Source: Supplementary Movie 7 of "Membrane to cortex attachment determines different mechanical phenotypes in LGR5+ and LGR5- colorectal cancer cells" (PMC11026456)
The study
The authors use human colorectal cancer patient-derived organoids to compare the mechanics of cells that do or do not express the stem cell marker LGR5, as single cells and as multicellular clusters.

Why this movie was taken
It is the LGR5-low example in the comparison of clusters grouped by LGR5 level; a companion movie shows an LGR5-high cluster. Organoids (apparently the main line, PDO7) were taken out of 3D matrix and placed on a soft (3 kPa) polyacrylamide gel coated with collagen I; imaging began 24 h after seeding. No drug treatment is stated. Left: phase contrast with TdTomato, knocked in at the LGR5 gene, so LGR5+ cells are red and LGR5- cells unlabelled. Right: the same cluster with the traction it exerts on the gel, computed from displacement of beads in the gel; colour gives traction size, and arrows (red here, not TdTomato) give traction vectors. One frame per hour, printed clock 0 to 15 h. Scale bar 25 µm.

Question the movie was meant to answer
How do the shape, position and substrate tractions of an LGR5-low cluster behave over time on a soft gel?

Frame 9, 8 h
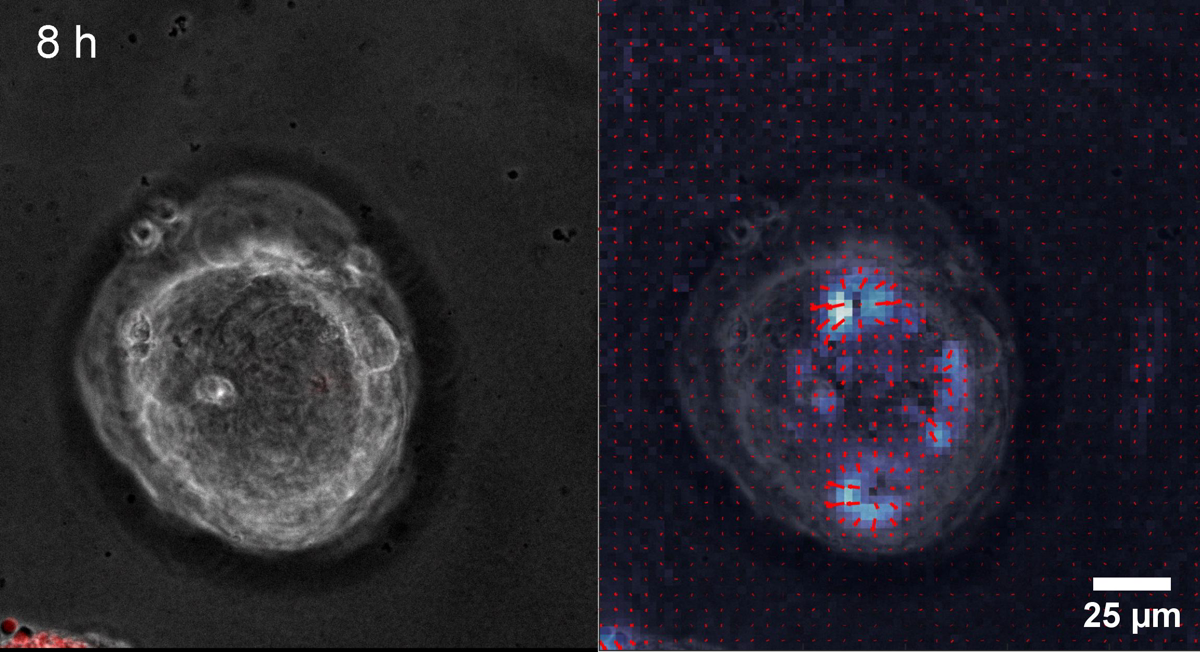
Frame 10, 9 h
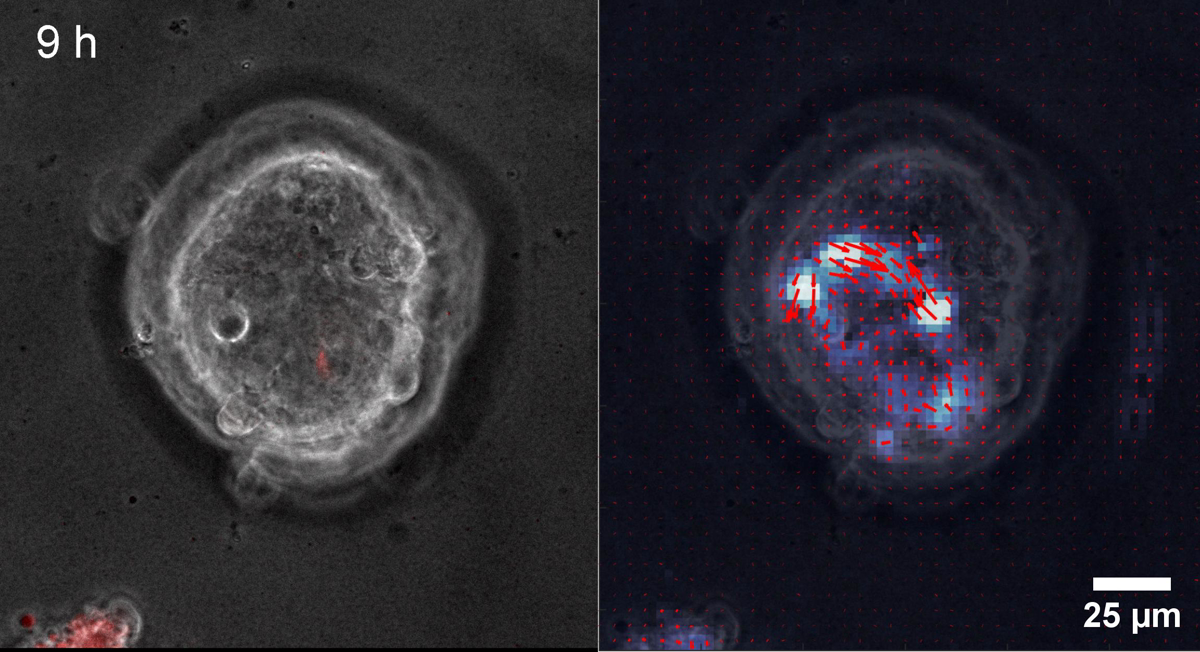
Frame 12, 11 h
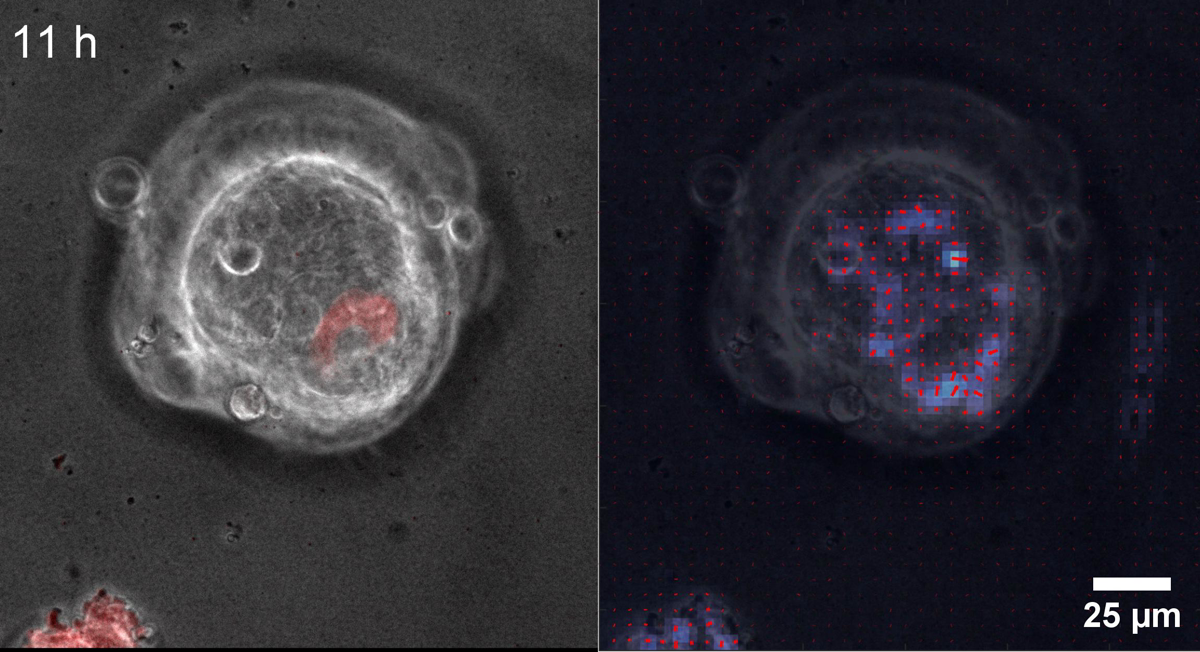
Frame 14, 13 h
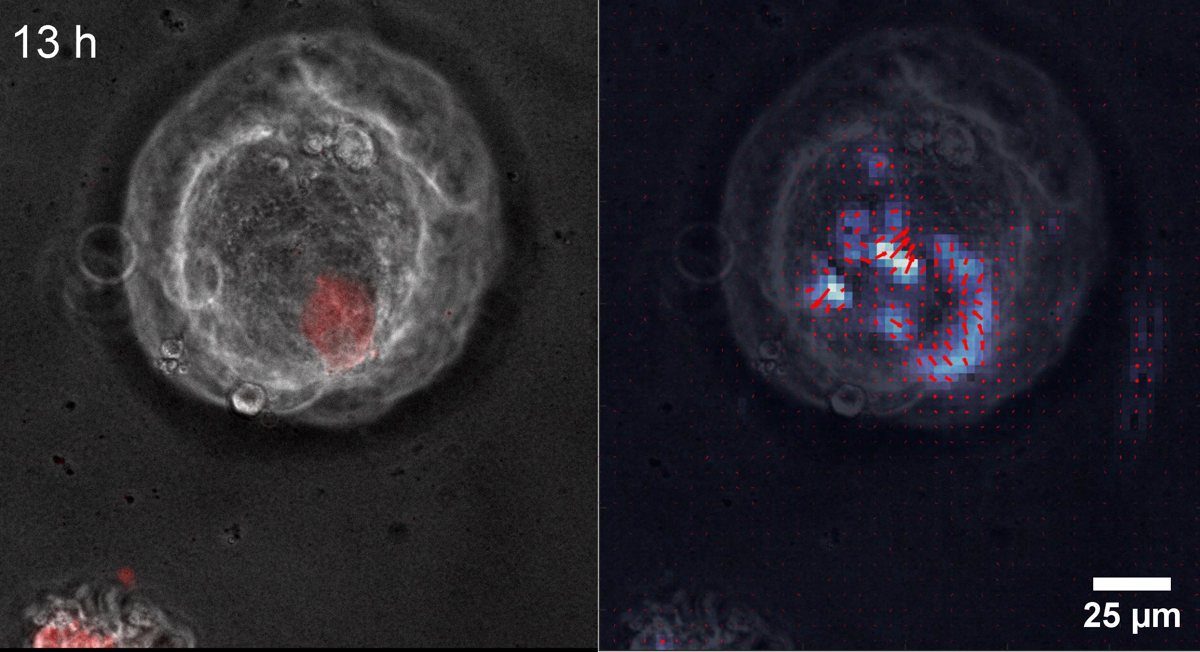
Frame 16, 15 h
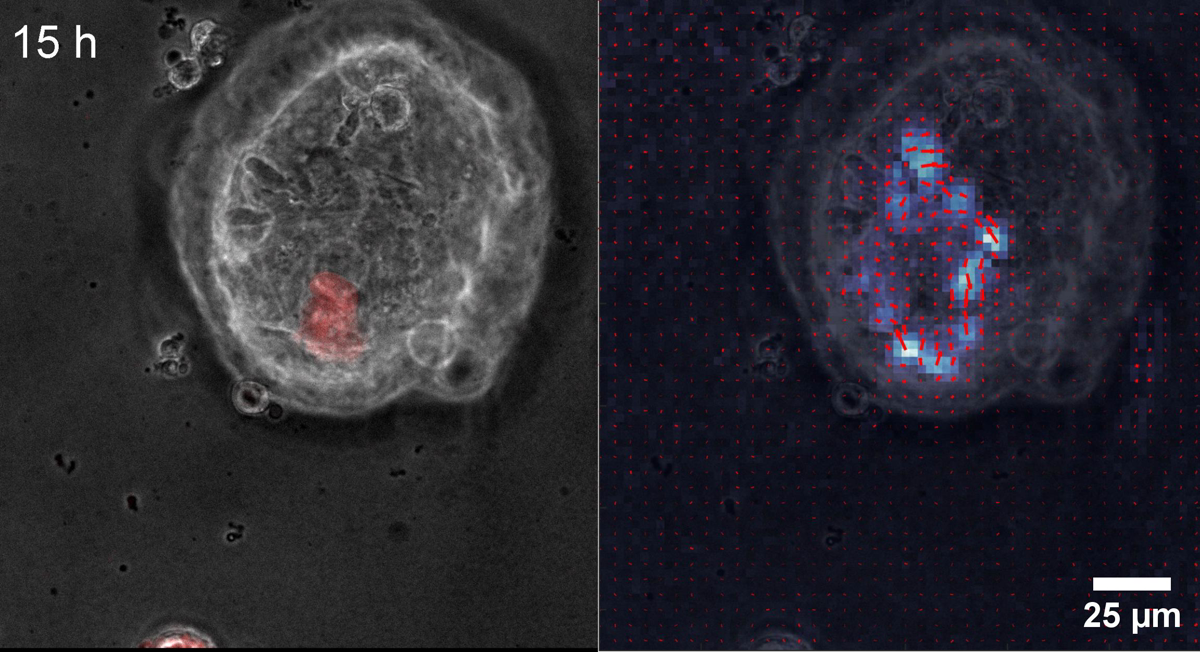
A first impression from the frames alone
Labelled cell passes from crescent to closed ring around a clear round core, then to a compact patch, resembling cell-in-cell engulfment. Seen: a thin arc at 10 h, a thick crescent at 11 h, a ring around a dark core of about 13-15 µm at 12 h, and a largely filled angular patch at 13 h. Total label changes little between ring and patch. Known: crescent-shaped outer cells around a rounded inner cell are typical of entosis and cell cannibalism in epithelial tumours. Inference: an LGR5+ cell may wrap and then cover, engulf or lose an unlabelled neighbour. Alternatives are a large vacuole or lumen that collapses, a cell curved around a rounded mitotic neighbour, or a spread cell whose nucleus excludes the reporter. Each alternative would also be informative.

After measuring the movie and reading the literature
Red ring around a dark core: engulfment unproven
In one tumour-cell cluster, one red stem-like cell appears over hours as an arc, then for one frame a ring around a dark round body, then a filled patch; a curved cell sinking into the thin plane being imaged could give this without one cell swallowing another, but neither reading was tested.

The main test, a depth series with membrane and nuclear labels, cannot be run on this movie. So the shape is shown and its cause is not.

What is seen, in 1 cell of 1 movie: a TdTomato-positive cell is a thin arc at 10 h, a crescent at 11 h, a closed ring at 12 h and a patch from 13 h. The ring is closed on 36 of 36 rays, with a 13.4 µm core at 3-4% of its displayed signal. It is present in 1 of 16 frames. Label falls only 5% from ring to patch.

Engulfment is not shown. Between 9 and 12 h label grows 19-fold, mostly by area and not by peak brightness. The clusters were imaged on a spinning-disk microscope and their label was measured in one plane 2 µm above the gel. If the movie shows that plane, a cell sinking into it would seem to grow from nothing. In the paper's Movie 1 stack, one feature goes from arc to ring to open hook through depth alone. That proves such a series can arise without time, not that it did here; its hole is only 5-6 µm. In Movie 6 one bright region surrounds dim bodies and later lies open beside them, but those bodies keep 0.48-0.60 of the signal and one of four measurements was fully closed.

Several results go against my reading or limit it. Conserved label with a 26% smaller outline fits a cell closing over the core as well as a moving section. Cluster sharpness is lowest at 11-12 h, so a slight change of depth is possible; this would favour sectioning but also makes the shapes less trustworthy. A dim spot at 13-14 h keeps the cell's own nucleus in play. TdTomato seems to fill nuclei in Fig. 1, but I did not measure it.

In published entosis the stiffer cell enters the softer host. The source finds LGR5+ cells stiffer, yet here the LGR5+ cell is outside. This weakens the entosis reading without excluding it.

The source does not mention the event, and Fig. 3b skips the hours that show it. Cell-in-cell figures are already reported in colorectal tissue. I put a curved cell sectioned beside or around a round neighbour at about 55%, engulfment at about 12%, and nucleus or vacuole at about 12% each. The specific new case, a stiffer LGR5+ host enclosing an LGR5- neighbour, stands at 10%.

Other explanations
(1) Engulfment or entosis, about 12%. For: closed ring, cell-sized core, then infill with label conserved. Against: closed in one frame only; no inner nucleus, membrane or vacuole seen; in published entosis the stiffer cell enters the softer host, while LGR5+ cells are the stiffer type here yet lie outside. (2) Own nucleus excluding the reporter, about 12%. For: nuclear size; dim spot left in frames 14-15; displayed contrast is exaggerated by clipping. Against: TdTomato appears by eye to fill nuclei in figures and stack; nuclear-to-cytoplasmic ratio was not measured. (3) Vacuole, lumen or debris, about 12%. For: round, empty of label; round vesicle-like objects occur in this cluster. Against: by eye, core texture resembles its surroundings. (4) Rounded mitotic neighbour pushed against the cell: a form of the preferred reading; no chromosomes seen. (5) Rising reporter expression may add to the label (the paper reports rising TdTomato in sorted LGR5- cells over 100 h); area growth at steady peak fits entry into the plane better. Remainder about 9%: other or mixed.

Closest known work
PMC10907354 (opened at passages) is nearest: entosis review with its authors' histology of 64 colorectal cancer patients, sickle-shaped outer nuclei. Same tumour type and outline; differs in fixed tissue, nuclear shape, no LGR5. PMC12524069 (opened at passages): stiffer inner cell pulled into softer host; other cell lines. PMC11026456, the source (opened): same data, no report. Openings only: PMC10787830, PMC6695441, PMC9816111. What would be new is only a live LGR5+ cell enclosing an LGR5- neighbour in an organoid cluster, and that is not shown. Title and abstract searches found no such paper.

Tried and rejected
Rejected: lateral drift, repeated frames and red saturation. Not rejected: a small depth change, since cluster sharpness dips in frames 12-13. Inconclusive: phase contrast for an inner nucleus; Movie 6 as a direct repeat, since its bodies are not empty. Not run: nuclear TdTomato ratio, high-magnification search of Movies 8-10. A first Movie 1 crop missed the ring; re-centred in a check. My earlier label 'artefact' was too strong: the shape is real and the sectioning account is untested in this movie.

